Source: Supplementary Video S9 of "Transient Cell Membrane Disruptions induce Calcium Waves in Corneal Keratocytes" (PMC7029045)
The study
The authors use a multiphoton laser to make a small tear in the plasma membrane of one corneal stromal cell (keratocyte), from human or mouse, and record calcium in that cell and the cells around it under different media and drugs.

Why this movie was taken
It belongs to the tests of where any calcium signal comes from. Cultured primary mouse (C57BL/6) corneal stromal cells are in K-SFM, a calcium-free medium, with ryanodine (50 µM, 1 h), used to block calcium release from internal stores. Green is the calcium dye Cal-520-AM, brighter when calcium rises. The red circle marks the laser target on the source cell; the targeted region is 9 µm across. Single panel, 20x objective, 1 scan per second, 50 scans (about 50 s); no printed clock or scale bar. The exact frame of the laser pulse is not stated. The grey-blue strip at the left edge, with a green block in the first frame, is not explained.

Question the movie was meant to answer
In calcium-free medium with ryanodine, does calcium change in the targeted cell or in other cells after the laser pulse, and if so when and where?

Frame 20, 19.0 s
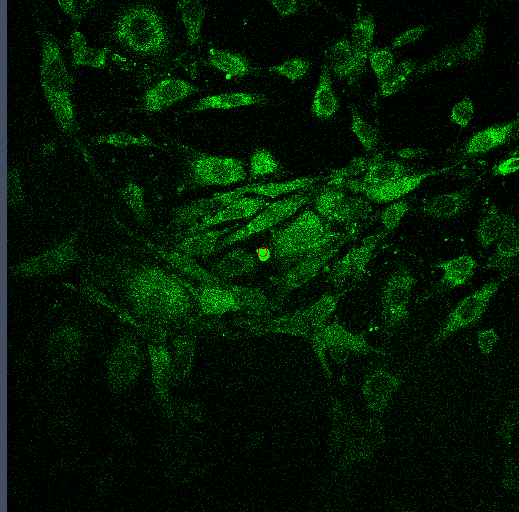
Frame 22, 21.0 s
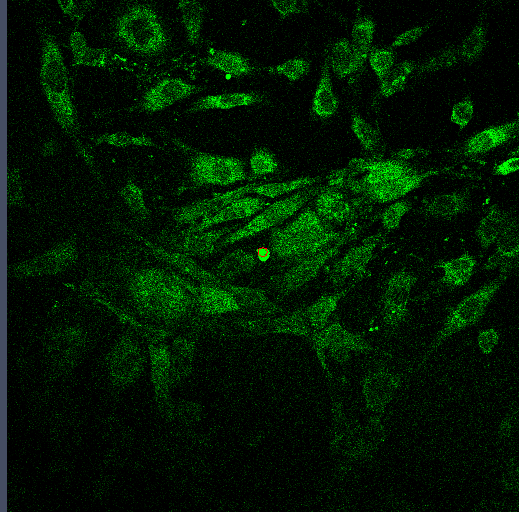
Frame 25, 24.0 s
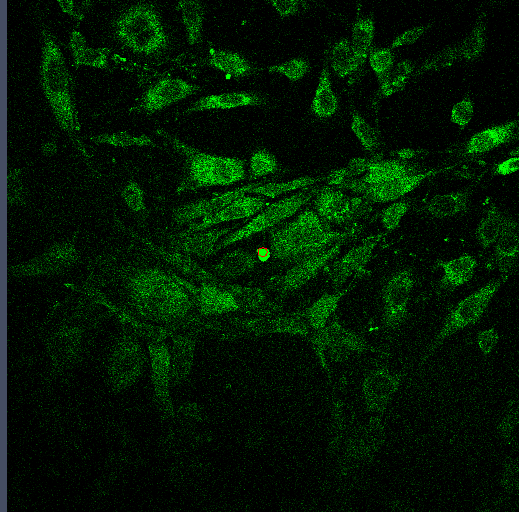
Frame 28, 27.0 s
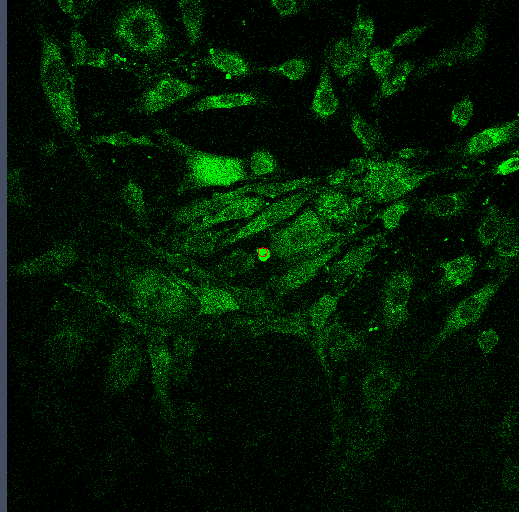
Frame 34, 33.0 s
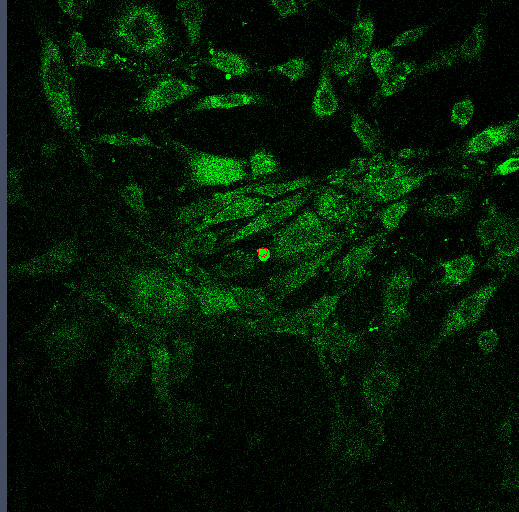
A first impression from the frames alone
A late, strong calcium wave enters a cell at its wound-distal process and runs toward the wound. Frames: Cal-520 rises in the outward process at 22-24 s, then in the far end and centre of the body at 24-25 s, and last in the end facing the wound at 26-27 s. A signal arriving directly from the wound should reach the near side first. Established: calcium waves can start at regions rich in receptors or IP3 receptors and travel regeneratively. Inference: the process may be a sensitive initiation site, or it may receive a relayed signal from a contact on that side. The process points toward an elongated cell farther out, which shows no obvious prior rise. With ryanodine present, regenerative IP3-receptor release would be sufficient.

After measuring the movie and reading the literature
Calcium wave enters one cell from far side
About 22 seconds into the recording, one cell near a laser-wounded neighbour brightened first around the bases of two thin extensions on its side away from the wound, and a calcium wave then crossed the cell body to its wound-side end over about three seconds.

What counts against a wide claim comes first. The inward-leaning wave is one cell of ten with a measurable direction in this movie; three ran tangentially and six outward. Thin processes do not usually lead: of 30 process-body junctions in five movies, 3 were thin-first, 9 body-first and 18 unresolved. The tests that would show cause, namely faster imaging, contact staining, drug block on this preparation and replicates, cannot be run here.

The event itself is real. A stromal cell up and to the left of the wound has two thin processes on its left. Calcium reaches half-rise near their bases at frames 22-23, in the left end of the body at 24.3, the middle at about 25, and the right end, nearer the wound, at 27.4. Columns through the body form a smooth series. The field does not drift, and the late end lies beyond the nucleus, so nuclear filling is not the cause. The front moves about 14 px/s, roughly 11-13 um/s, at 51-69 degrees to the line toward the wound: obliquely back, not straight back.

Two details narrow the biology. The outer upper process trails its base by 1.24 frames and the elongated cell beyond stays flat, so the signal did not arrive through that tip. The round cell almost touching the right end fired at frame 14.3 without triggering it, so an active close neighbour was not sufficient.

Why the left side? A slow messenger may have crossed threshold there first, or the spindle cell below-left, rising at 20.9, may have handed it on; onset ranges overlap and the movie cannot decide. A regenerative wave after a small local rise is inference from the traces. Ryanodine and calcium-free medium make IP3-driven release plausible, but untested, and apyrase had no significant effect in the paper's mouse cells.

In the five other movies opened, one weak inward case appears, in S21, with about one frame of lag; under BAPTA no cell passed the response criteria.

The paper reports responder counts and whole-cell areas, not within-cell direction; Fig. 3 shows two stills of this movie. Process-to-body propagation is known in astrocytes, as are slow distal waves in calcium-free medium. What remains new is a single clear example in a wounded stromal culture: well measured, atypical and unexplained.

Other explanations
1. Relay from the spindle cell just below-left, about 30%. For: its left part rises at 20.9 [20.1-21.3], about 1-2 s before the inner lower-left process (22.1 [20.6-23.5], ranges overlap) and 3.4 s before the body; a spot to the south-west rises at 17.9. Against: the region between stays flat and no contact is seen. Order alone cannot separate relay from a passing diffusible front.

2. Relay from the elongated cell beyond the upper-left tip (reader's suggestion), about 4%. That cell stays at baseline (42.5, SD 1.1; 41.7-44.6 in frames 19-24) and the outer process is late.

3. Spontaneous event unrelated to the wound, about 8%. It falls in sequence with other responders, but there is almost no pre-pulse record.

4. Artefact (drift, nuclear filling, clipping, light from a neighbour), about 3%. Contradicted by checks. The process belonging to another cell is unlikely: brightening is continuous into the body.

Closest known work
PMC10278990 (passages opened), nearest in intracellular order: astrocyte calcium starts in distal processes, then enters the soma. Differs: astrocytes in running mice, no wound; here the outer process lags its base.

PMC11089000 (passages opened): centripetal, thresholded process-to-soma propagation in hippocampal astrocytes; same comparison.

PMC5640625 (passages opened), nearest in setting: mechanically triggered astrocyte waves, distal transients carried by ATP at about 9 um/s, also in calcium-free medium. Differs: intercellular front speed; no reversed intracellular direction in passages read.

PMC3531288 (passages opened): cell-to-cell lag in endothelial chains. PMC3706728 (abstract opening only): model of microdomains nucleating network events.

PMC7029045 (source, opened): same movie, whole-cell counts.

Left as new: one wounded-culture stromal cell crossed obliquely from its wound-distal side. I found no report in nine searches of titles and abstracts, which cannot exclude one.

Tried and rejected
- Thin processes as a general trigger zone: run for this revision and came out against it, 3 thin-first, 9 body-first, 18 unresolved of 30 junctions. For this cell the near-process base counted as body, so its result (body first, 1.24 frames) means outer process after base.
- A general inward rule: in S9 1 of 10 directed cells ran inward (<70 degrees), 3 tangential, 6 outward. The earlier segmentation at the same significance gave 2, 1 and 7 of 10; its second cell, at 60 degrees, was 70 degrees with onset later farther from the wound (rho +0.61) in a check. Automatic segments sometimes merge or split cells.
- Strong repetition in S21: about one frame of lag.
- Entry through the process tip: tip late, elongated neighbour flat.
- Drift, repeated frames, clipping, nuclear lag.
- Not possible here: apyrase or gap-junction block on this preparation, faster imaging, contact staining, replicates of this condition. Apyrase and 18a-GA movies exist in DMEM but were not opened.

